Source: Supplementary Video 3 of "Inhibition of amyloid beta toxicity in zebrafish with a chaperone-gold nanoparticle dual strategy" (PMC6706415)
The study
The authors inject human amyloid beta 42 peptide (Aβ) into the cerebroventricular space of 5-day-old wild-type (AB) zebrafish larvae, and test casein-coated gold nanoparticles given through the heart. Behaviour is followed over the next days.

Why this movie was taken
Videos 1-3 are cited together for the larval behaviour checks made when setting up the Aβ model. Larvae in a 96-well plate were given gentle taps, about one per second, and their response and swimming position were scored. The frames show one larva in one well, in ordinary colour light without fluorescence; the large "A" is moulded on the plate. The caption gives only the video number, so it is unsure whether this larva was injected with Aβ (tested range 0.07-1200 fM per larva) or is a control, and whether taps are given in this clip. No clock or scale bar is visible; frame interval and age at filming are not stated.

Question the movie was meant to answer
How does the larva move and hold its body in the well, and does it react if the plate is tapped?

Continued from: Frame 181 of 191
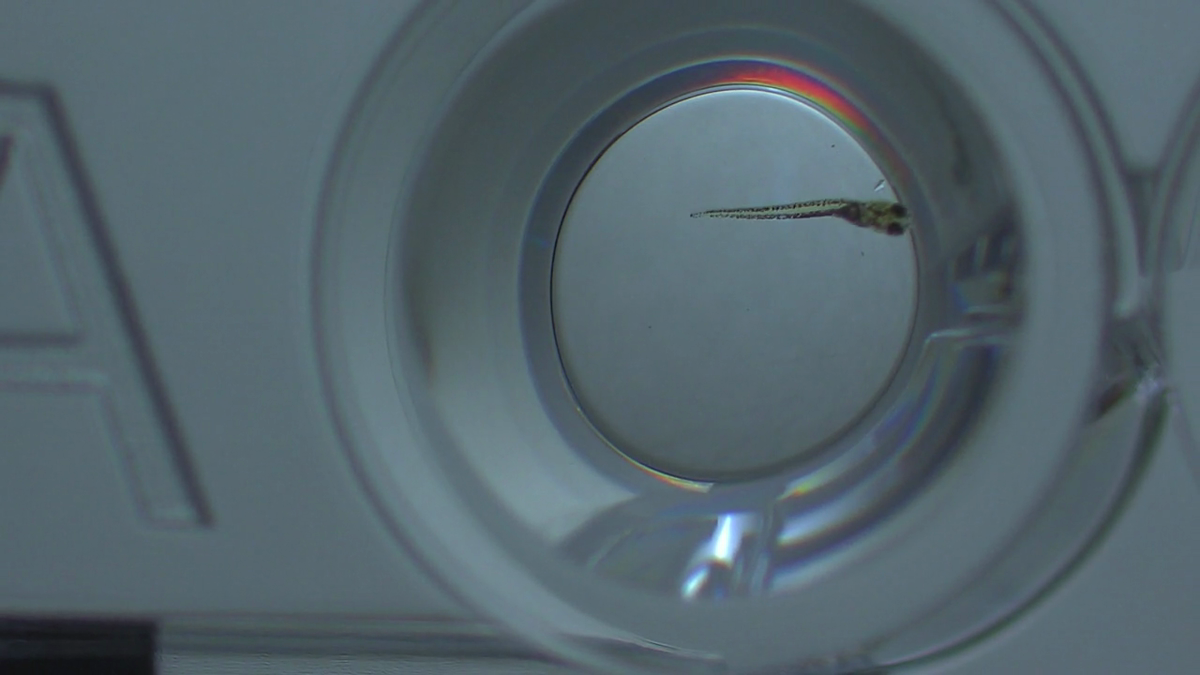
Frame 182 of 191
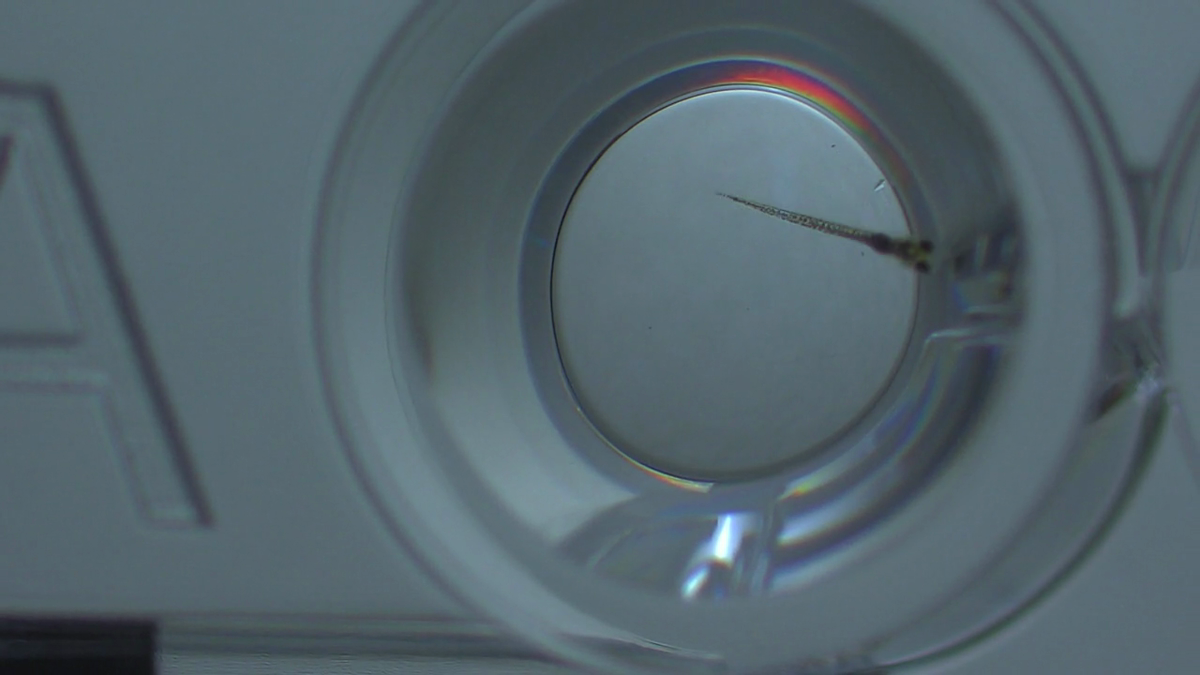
The larva rights itself: the partial tilt left after its dash is corrected within one frame step, together with a small forward move. The two widely spaced melanophore rows draw into a narrower speckled band, the swim-bladder region lies nearer the midline, and both eyes sit more evenly on either side of the head, as expected when the view shifts from partly side-on to more dorsal. The held bend falls from about 10 degrees to a few degrees in the same step. This supports the roll proposed in the last note.

The body also turns almost 20 degrees and the head advances roughly a fifth of a body length along the wall. Because the tilt and bend persisted during stillness and ended with movement, active correction is more likely than passive buoyancy alone. In larval zebrafish, vestibular signals of roll drive brainstem and spinal circuits that bend the body and correct posture (PMC10006170); that pathway probably acted here, although wall contact could have helped. Neither tail beats nor fin strokes are resolved. The plate stays still, so a spontaneous corrective bout is favoured, with slight head softness suggesting residual motion or a depth change.

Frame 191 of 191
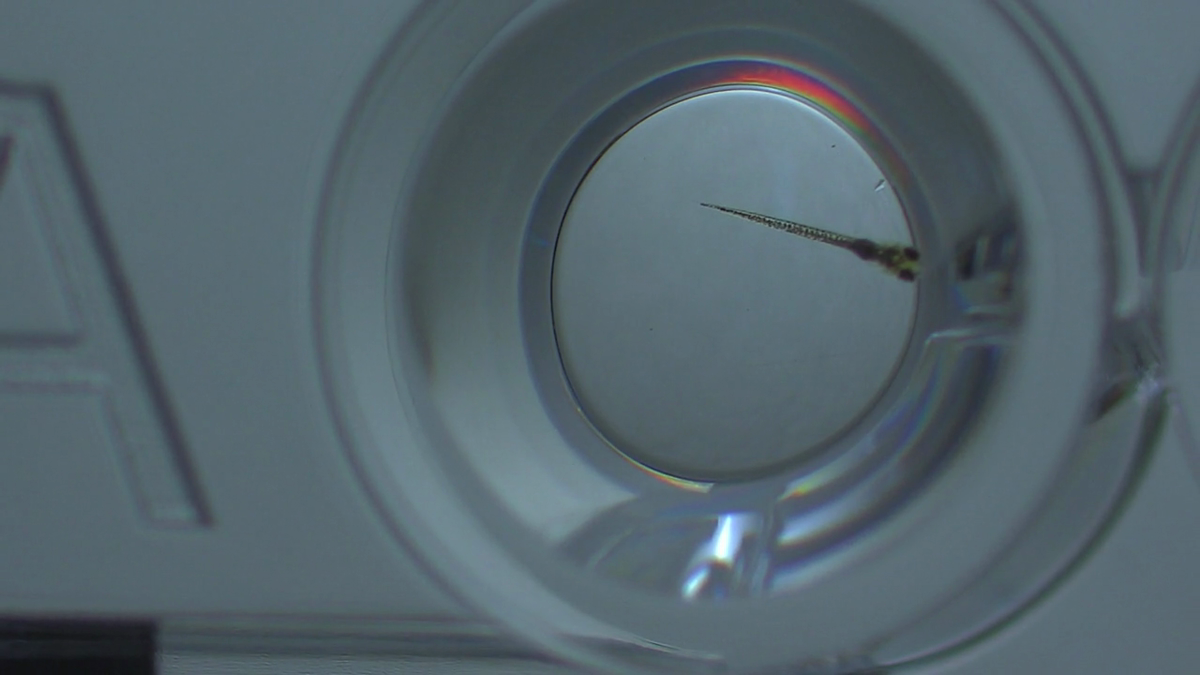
The larva returns to rest after its righting movement and keeps the posture it regained, so the roll correction holds. Both eyes stay visible on either side of the head, the trunk is nearly straight, and the tail pigment remains in a narrow band. The whole animal slips slowly backward from the wall by less than a tenth of a body length, mostly over the first five frame steps, then almost stops without changing heading or bending its tail. This is probably passive rebound from wall contact or residual water flow, braked by drag; unresolved pectoral-fin backing could also contribute. The tail sharpens as motion fades.

Over the clip, this larva shows working swimming, steering and balance circuits, and one strong plate jolt was followed by a near-reversal, probably an escape. With only one clear stimulus and no known treatment, response reliability and any Aβ effect remain undetermined.

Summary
A zebrafish larva moves in bouts: hindbrain neurons start and steer each one, spinal circuits contract the trunk muscles, and drag stops the body when drive ends. Inner-ear and lateral-line hair cells can trigger an escape through Mauthner and related neurons, while vestibular reflexes and buoyancy help keep the animal upright. These circuits are known from other work; only their output is visible here.

Up to frame 77 the larva alternated rest with short, mostly wall-following bouts, including turns of about 40 degrees (frames 40-64 and 70-72). A relocation at frames 39-40 was unresolved and came with a very slight plate shift. A sharp plate jolt at frame 78 was followed by a heading change of about 165 degrees by frame 80 and probably a dive: the larva then rested lower in the well, near the floor (frames 80-153). It resumed wall-following bouts (frames 100-101, 135-141, 154-158). At frames 174-175 it dashed across the well without a visible jolt. It stayed partly rolled and slightly bent afterwards, righted itself at frames 181-182 and rested until frame 191.

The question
The movie answers this partly. Movement and body position are clear: the larva swims in brief bouts, often along the wall, and rests nearly straight with both eyes usually visible (frames 70, 170, 191). Its one marked roll was corrected (frames 175-182).

The reaction to a tap is supported by one event, the near-reversal after the jolt (frames 77-80). It was probably an escape, but no C-bend or latency is resolved. In Supplementary Video 1 a jolt of similar size left another larva in the same posture, so shaking alone does not explain the reversal. Much smaller plate shifts, under 0.5% of a body length, came just before or with movement twice (frames 23-25, 39-40) and without it once (frame 59), so they are too weak and too few to score. The slow image shift at frames 122-153 was refocusing and cannot count as a failed response. With one clear stimulus, no timing and unknown treatment, response reliability and any Aβ effect remain undetermined.

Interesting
First, the turns ran one way around the well early on (frames 6-39), the opposite way after the unresolved relocation (47-72), and back in the first direction after the escape (100-175). Unstimulated larvae also chain same-sided turns and switch sides, under a hindbrain turning region (PMC4841782), so the escape need not have reset anything, and wall guidance could explain it equally well. Confidence is low. Tracking turns in a wide arena before and after taps, with hindbrain calcium imaging, would test this.

Second, while rolled and still, the larva held a bend of about 10 degrees near the swim bladder, apparently toward its raised side, and lost both roll and bend with one small movement (frames 177-182). This matches a known righting reflex (PMC10006170), but wall contact could also bend the body. I am moderately confident of the roll, less so of the reflex. High-speed side and top views, in larvae with and without working utricular otoliths, would test it.

Third, the probable dive suggests that the escape had a vertical part and that the larva then stayed low. I am fairly confident of the depth change, less so that the tap caused a lasting preference. Filming from the side during repeated taps would separate an escape dive from chance sinking.

